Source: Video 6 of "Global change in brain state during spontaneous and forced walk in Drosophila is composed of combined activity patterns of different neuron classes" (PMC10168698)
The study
The authors fix the head of a living adult female fly to a holder, open the back of the head capsule and leave the legs free to move on a small ball. They record calcium activity across the whole brain with fast light field microscopy while cameras film the behaviour, and ask how brain activity relates to walking, turning, grooming and rest.

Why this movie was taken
It is an example trial from the part asking where in the brain walk-related activity starts. Left panel: infrared view of the fly and the surface under its legs. Right panel: brain activity, from GCaMP fluorescence (brighter when calcium rises); the methods say such summary movies show maximum projections of the ΔF/F volumes (change relative to average signal). The driver line (probably pan-neuronal), GCaMP version, ball type, frame rate, playback speed and scale are not stated for this movie. No clock, scale bar or region labels are visible in the frames supplied.

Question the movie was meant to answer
When and where does brain activity change in relation to the fly's behaviour, and how is it distributed over time?

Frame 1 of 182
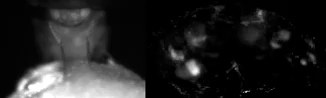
The system is a living fly's brain coupled to the legs it controls. Neurons in the paired hemispheres integrate sensory, motor and internal-state signals. Descending neurons carry commands through the neck to leg circuits in the ventral nerve cord, and ascending neurons return information about leg movement. Spiking and synaptic input open calcium channels, so GCaMP brightens where neurons become active, but it lags their electrical activity and pools many cells. The experiment asks where activity changes when the fly begins to walk: regions that lead could help start walking, whereas those that follow could carry feedback or a change in arousal.

At present the fly appears to be standing, with thin legs reaching down from the body to the curved surface, though one frame cannot exclude a step in progress. Its brain is active only in patches: a few compact lateral regions on both sides have calcium above their own average, most strongly in one lower lateral spot, while most of the brain is near or below average. This looks more like local, unevenly paired ongoing activity than a brain-wide walking response. Dark regions are not necessarily silent, since ΔF/F shows change, and the thin bright lines at the brain's rim and midline may reflect slight brain movement.

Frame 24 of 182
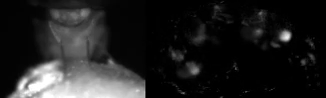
The fly keeps standing, with its legs in the same place throughout, so the first frame was not caught mid-step. Yet its brain is not idle: activity passes from one local region to another without visible movement. Neurons in the lower lateral region that was strongest at the start quiet down, their GCaMP signal fading smoothly, while a compact upper lateral region in the opposite hemisphere brightens steadily, becomes the strongest site and then levels off. A small spot medial to it rises more weakly.

Because the regions change in opposite directions and stay in place, a uniform brightness change or brain movement is unlikely to explain this. The fade probably combines reduced firing with calcium clearance and slow GCaMP decay, and the rise probably reflects renewed local input or spiking. These may be independent ongoing fluctuations; their order does not show that one region drives the other. Such resting activity is the background against which any walk-related change must be judged.

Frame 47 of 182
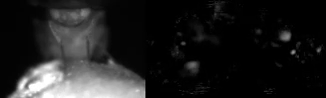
The fly still stands with its legs planted, while its brain keeps shifting activity among small local sites. The upper lateral region that had become strongest now winds down, dimming first quickly and then slowly, and the diffuse area medial to it fades further, which fits reduced input plus gradual calcium clearance and GCaMP decay. The lower lateral region of the opposite hemisphere keeps dimming, then abruptly brightens again late in the interval, so its neurons were renewing their activity rather than simply decaying. The glow now fills a somewhat different part of that region, so a partly different set of neurites may be involved.

At about the same time, a small compact spot lights up lateral to the upper region, and a fainter one appears in the opposite hemisphere at a roughly matching position. They could be paired structures sharing input, but this is a guess. With no step visible yet, this could be ongoing activity or early preparation; only later timing can tell.

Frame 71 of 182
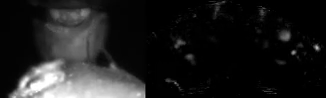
The fly breaks its stance at the very end of this interval: one leg leaves its planted position and another, on the opposite side, takes a different posture. This could start a walk, but a single step or grooming is not excluded.

Before that, the brain again shifts activity locally. The lower lateral region brightens, then dims as its glow narrows and shifts, suggesting that different neurites take over within it. The small spot above it strengthens and spreads into a lobed cluster, probably as neighbouring neurites join. In the opposite hemisphere, the upper lateral region recovers to nearly twice its low, then falls back almost to where it began, and its small lateral neighbour flares, fades and partly recovers. That divergence weakens my guess of shared input to paired spots.

The cluster grows before the legs visibly move, but similar fluctuations occurred during rest, so it need not be a walk command. A spot at the far lateral edge of that opposite hemisphere is closer in time: its signal climbs about fivefold as the first legs shift. It too lit up during rest, so its timing alone does not make it a trigger. No brain-wide rise accompanies the movement yet, perhaps because GCaMP lags. The brighter line along the lower rim may reflect brain movement.

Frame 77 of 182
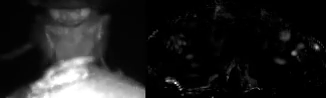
The fly has started to walk: its legs now take turns stepping and push the ball around. The surface markings creep at first and then slide steadily sideways beneath it, suggesting a turning component. The leg planted beside the body lifts and swings out, then one on the opposite side extends. This coordinated stepping makes grooming an unlikely explanation for the earlier posture change.

The brain begins to add a more widespread pattern to its local activity. Faint signals emerge on both sides of the lower midline around the leg lift and become clear by the end, joined by a weak upper midline glow. The lateral cluster breaks into small spots, while several opposite-hemisphere sites persist. The lower midline signal may include descending commands or ascending leg feedback. It becomes clear only after the ball moves, but GCaMP lag prevents calling it a consequence. Its thin outlines and the bright rim could also reflect brain movement during stepping.

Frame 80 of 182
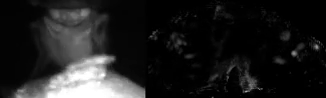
The fly keeps walking while its brain recruits a larger area around the lower midline. Its outstretched leg swings back beside the body as the opposite leg bends, and the ball markings keep sliding the same way, consistent with sustained turning, although forward movement is hard to judge from this view.

Neurons on one side of the dark midline gap brighten first, filling a patch that had been a faint outline; the GCaMP signal then spreads diffusely over the top of the gap and into the other side. This growth strengthens the case for real neural activity, because the bright streak along the lower lateral rim fades to almost nothing meanwhile. Movement may still sharpen the edges. If this is the gnathal region, which is a guess, descending and ascending fibres could both contribute. The unequal sides might reflect turning, but one episode cannot show that.

The lateral sites barely change, so this is a regional recruitment on top of ongoing activity, not yet a brain-wide rise.

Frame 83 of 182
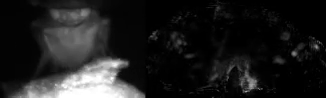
The fly completes another step and its turning slows, yet neurons around the lower midline stay active and continue to brighten. One leg swings outward beside the body and is drawn back by the end, while the body swings from a skewed posture to a more centred one. The surface under the legs slides the same way as before, quickly at first and then at less than half that speed. This could be a pause between steps or the end of a turn.

The GCaMP signal rises on both sides of the midline gap, by about half in the patch that brightened first and nearly twofold on the other side, which remains much weaker. Growth that outlasts the fast movement fits calcium building up over several steps, with slow indicator kinetics, although sustained firing would look similar. It also makes brain movement an unlikely sole cause, since the patches do not rise and fall with the step. The lateral sites hold steady or dim slightly, so the recruitment remains regional.

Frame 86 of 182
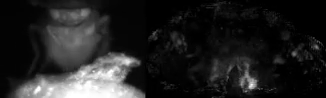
The fly speeds up again, so the slowing I described was a pause between steps rather than the end of a turn. The ball creeps at first and then slides faster in the same direction, while one leg swings far out from the body and returns to a bent posture beside it. Some markings also rise as they slide, so sideways stepping may contribute along with turning.

The lower midline neurons are still being recruited through this step. The GCaMP signal in the stronger patch climbs by more than a third, as fast as before, and the weaker side grows by about two thirds. Calcium is thus still accumulating rather than balanced by clearance, which fits firing maintained across several steps.

A faint haze now extends above the midline gap and out across the brain: the area visibly above baseline grows from under a third to about half of the projection. This is the first sign of a spread beyond the lower midline, though it is still close to background and a projection counts any depth. Two spots in the more strongly recruited hemisphere dim at the same time, which argues against a simple change in overall brightness.

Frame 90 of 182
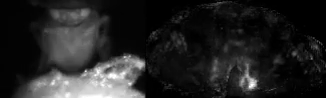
The fly keeps walking and turning the ball the same way, and its activity now spreads from the lower midline into the central brain and, more weakly, over most of the rest. The leg that was planted out to one side draws in toward the body, while the surface markings slide steadily sideways without the earlier pauses.

The haze I called close to background strengthens step by step into several small patches around the midline above the gap, including a short transverse band. That progressive growth supports real recruitment of central neurons, still weak. The band might belong to the central complex, which in other work carries heading and locomotor signals, but a maximum projection cannot show depth. The lower midline patches are still brightening, now more slowly on the stronger side.

A dim glow has appeared over nearly three quarters of the brain, including lateral areas that were dark at rest. A weak brain-wide rise with walking is known from similar recordings [PMC6395010], so this may be the start of one. It is uneven, since two lateral spots in the more strongly recruited hemisphere keep dimming. The central rise visibly follows the lower midline rise, which could reflect spreading leg feedback or arousal, though differing calcium build-up could also produce this order.

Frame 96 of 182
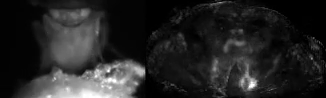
The fly stops turning the ball one way and begins to turn it slowly back, while its central brain becomes more strongly recruited. The sideways slide comes to a halt, then the markings creep in the opposite direction and sink a little, as a thin leg reaches out onto the surface and the body shifts. So this is a change of direction within the bout, not just a slowing.

The faint transverse band grows quickly into a hooked arc with a compact patch above it. These stable, structured shapes strengthen the case for neural activity in defined neuropils. The central complex remains a plausible guess, and the arc's unequal ends could reflect heading or turning signals. Its growth through the reversal means that it does not simply follow turning in one direction.

Oblique streaks also emerge on both sides of the lower midline, one clearer than the other, perhaps paired tracts or neuropil edges. The stronger lower midline patch has reached a plateau, as expected if firing now balances calcium clearance, while the weaker side still rises. The dim glow has spread to about nine tenths of the brain even as the old lateral spots keep fading, so a broad, weak rise now underlies the stronger central pattern.

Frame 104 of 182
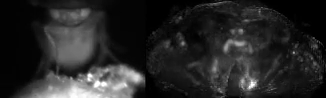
The fly's central brain becomes more strongly and evenly recruited even as the fly almost stops turning. The ball slips further back in the new direction, then nearly halts, but stepping or posture adjustment continues: one leg plants in front of the body, the opposite one withdraws from its place, and a third reaches out briefly late on.

The hooked arc brightens by about half and gains its weaker limb, becoming an inverted U, while the patch above it resolves into two paired spots. This near-symmetry supports paired midline neuropil, with the central complex still a guess, and weakens my suggestion that the unequal ends encoded heading or turning. A rise that outlasts ball motion could reflect continuing leg feedback, arousal or GCaMP lag, so it does not simply track ball speed.

A streak lateral to the lower midline emerges late on the side where it was less clear, and one upper lateral spot on that side brightens. The strongest lower midline patch holds. The background glow also keeps climbing and now covers nearly the whole brain, so the recruitment is broad but strongly graded, with the arc and lower midline far above the rest.

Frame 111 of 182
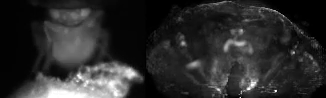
The fly turns the ball again, in the direction opposite to the first part of the walk, and a compact set of neurons on one side of the lower brain becomes active around the same time. The ball creeps sideways at first, then slides faster; a leg swings close beside the body, and late on the long-planted opposite leg leaves its place, so the near-halt was a pause.

In the hemisphere opposite the stronger lower midline patch, a faint lateral streak grows steadily into a bright wedge. Its rise begins during the creep, before the faster slide. With GCaMP lag, its neurons may have become active earlier still, perhaps through motor preparation or feedback from small leg movements. The matching streak opposite hardly changes. One-sided recruitment during a reversed turn makes a role in turning possible, but this is a single case.

The central arc approaches a plateau, consistent with sustained firing. The stronger lower midline patch changes shape without gaining signal, while the core on its weaker side brightens by more than half. The gap's edges and upper rim sharpen too, so brain movement may contribute there. The glow over the rest of the brain climbs to its highest level so far, late in the walk rather than at its start.

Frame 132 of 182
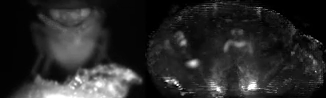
The fly stops walking and switches to lifting its legs, while its brain moves from the broad walk-related pattern toward a few strong local sites. The ball is nearly still throughout, yet a leg rises beside the head end on one side, another sweeps across the body, and one is then held raised on the opposite side. This looks more like grooming or pushing at the holder than stepping.

The lateral wedge dips briefly, then brightens quickly into a compact spot and levels off, as if its neurons reach sustained firing. Because it grows without ball motion, my suggestion of a turning role is weakened; leg feedback or a command for the new leg action fits better, though neither is shown. The lobed cluster above it also strengthens. The central arc holds and then dims, and the glow over the rest of the brain begins to fall, consistent with less walk-related drive plus GCaMP decay. The local sites rise against that decline, so they are not part of it.

Both lower midline patches brighten, the weaker one more noticeably, but the abrupt rim streak, striping and altered brain outline indicate brain movement, so part of that rise may not be neural.

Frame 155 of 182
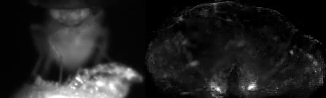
The fly brings its raised legs down and moves towards standing, and much of its recruited brain activity winds down. The ball hardly moves; one leg swings down in front of the body, plants on the surface and remains there. The opposite leg comes down only briefly beside the body and is then folded back up against the head.

The glow over the brain as a whole falls by about two fifths. The central arc holds briefly, then fades steadily to a trace, and its paired spots disappear sooner. The compact lateral spot and the lobed cluster above it fade over much the same period. Such a gradual, shared decline fits falling motor drive, leg feedback or arousal, smoothed by calcium clearance and GCaMP decay. The lateral spot's fade after the legs come down is compatible with a link to that leg action, but is not specific to it.

The lower midline neuropil loses its diffuse glow, yet its compact cores persist, dimming mainly at the end. They outlast the rim streak, so brain movement alone is a less likely explanation; continued postural feedback is possible.

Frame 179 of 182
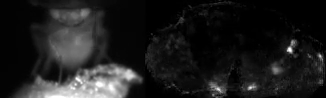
The fly stays nearly still, one leg folded against its head, then stretches that leg out, and strong one-sided local activity appears around the same time rather than the central pattern seen during walking. The ball stays still and the other visible legs stay planted; the leg reaches out beside the head late in the interval, comes down briefly beside the body and ends raised along it. This could be grooming or pushing at the holder.

The last trace of the central arc and the previously active lateral spot fade first. Then the opposite hemisphere's upper lateral spot flares into a lobed cluster, while a hook below it fills into a rounded patch, joined by a faint strand. Their rise begins two or three frames before the leg is clearly extended, when it makes only small movements at the head. These sites therefore cannot be only a response to the reach, though a motor command, feedback from the small movements or touch, and spontaneous activity all remain possible. They roughly mirror the earlier pair, suggesting matching neuropils recruited one side at a time.

One lower midline core brightens with a brief rim streak, which is probably brain movement; both cores then dim, consistent with falling walk-related or postural drive.

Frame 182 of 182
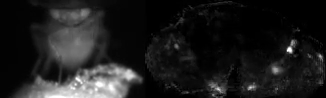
The fly brings the raised leg down, touches it briefly to the surface in front of the body and then withdraws it from view, while its other visible legs stay planted and the ball hardly moves. This quick reach looks more like posture adjustment or part of grooming than a new walking bout, and the central arc does not return.

The one-sided lateral activity outlasts the raised posture: the lobed cluster stays bright and the patch below becomes slightly brighter and more compact, as expected from continued firing or slow GCaMP decay. In the other hemisphere, a small upper lateral spot grows steadily as the leg comes down, and a faint transverse strand appears below it. The spot roughly mirrors the cluster, so my idea that these sites are recruited one side at a time is too strict; both can be active, unequally. Leg touch, a motor command or spontaneous activity could drive this, and the movie ends before it resolves. The lower midline cores keep dimming slowly without walking. They may follow posture as well as walking, or simply be decaying from their earlier activity.

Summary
In this fly, brain neurons send commands to the leg circuits through descending neurons, and ascending neurons report leg movement back. GCaMP shows the resulting calcium changes late and pooled over many cells. No time scale is given, so times are frame numbers.

While the fly stood (1 to about 66), activity moved among small lateral sites. Legs first shifted at 67-71 and the ball was turning by 73-77. Lower midline neuropil, possibly gnathal or posterior slope, emerged around the leg lift and strengthened on one side first (77-90). Central activity followed (83-90) and became an inverted-U arc with paired spots above it (96-111). A weak glow meanwhile spread over almost the whole brain, peaking at about 111. The fly reversed its turn at about 92 and nearly halted the ball, and a one-sided lateral wedge joined late in the reversed turn. It brightened further during leg lifting on a still ball (111-132). The glow, arc and wedge then faded (132-155). A later leg reach came with lateral activity but no arc, while the lower midline cores slowly dimmed (155-182). The system therefore shifted from local activity to midline, then broad recruitment, and back.

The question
Partly. Local activity precedes walking (frame 1), lower midline signal becomes visible around the first steps (74-77), and central activity follows (83-90). The lower midline patch that leads reaches half its rise at about 83, the arc at about 94 and the diffuse lateral brain at about 95-98. The arc is gone by the end, leaving local sites (182). Walking thus accompanies a staged, graded recruitment that becomes brain-wide but outlasts individual steps. A brain-wide rise with walking, with only local activity during grooming, is known from similar recordings [PMC6395010].

The movie does not show where walking originates. A far lateral spot brightened as the first legs moved, but lateral sites also fluctuated at rest, and GCaMP lag and brain movement blur the onset. It contains only one clear walking bout, and the projection removes depth, so region names and causal order remain unproven.

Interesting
First, the arc and the brain-wide glow kept strengthening through the turn reversal and near-halt (92-104). They may reflect a walking state or arousal rather than speed or one turning direction, or simply slow GCaMP decay. I am confident of the mismatch, but not of its cause. Faster indicators in central-complex lines, registered to an atlas and fitted against leg and ball motion, could separate these.

Second, lower midline recruitment visibly preceded the arc (74-96). Ascending neurons that encode walking and other actions reach the gnathal ganglia [PMC10076225], where descending neurons also have many endings; many other descending neurons receive input in the posterior slope [PMC6019073]. Feedback and commands could therefore both contribute, and different calcium build-up could mimic this order. My confidence is moderate for the order, low for feedback. Moving the ball passively, silencing ascending neurons and aligning many bouts would test it.

Third, lateral sites became active unequally in the two hemispheres around leg lifts (111-132, 168-182), the last starting just before the leg was clearly extended. They might carry leg-specific touch or motor signals, but similar sites also fluctuated at rest, so my confidence is low. Tracking each leg, touching single legs and comparing left with right lifts, with a calcium-insensitive fluorophore to control for movement, would help.

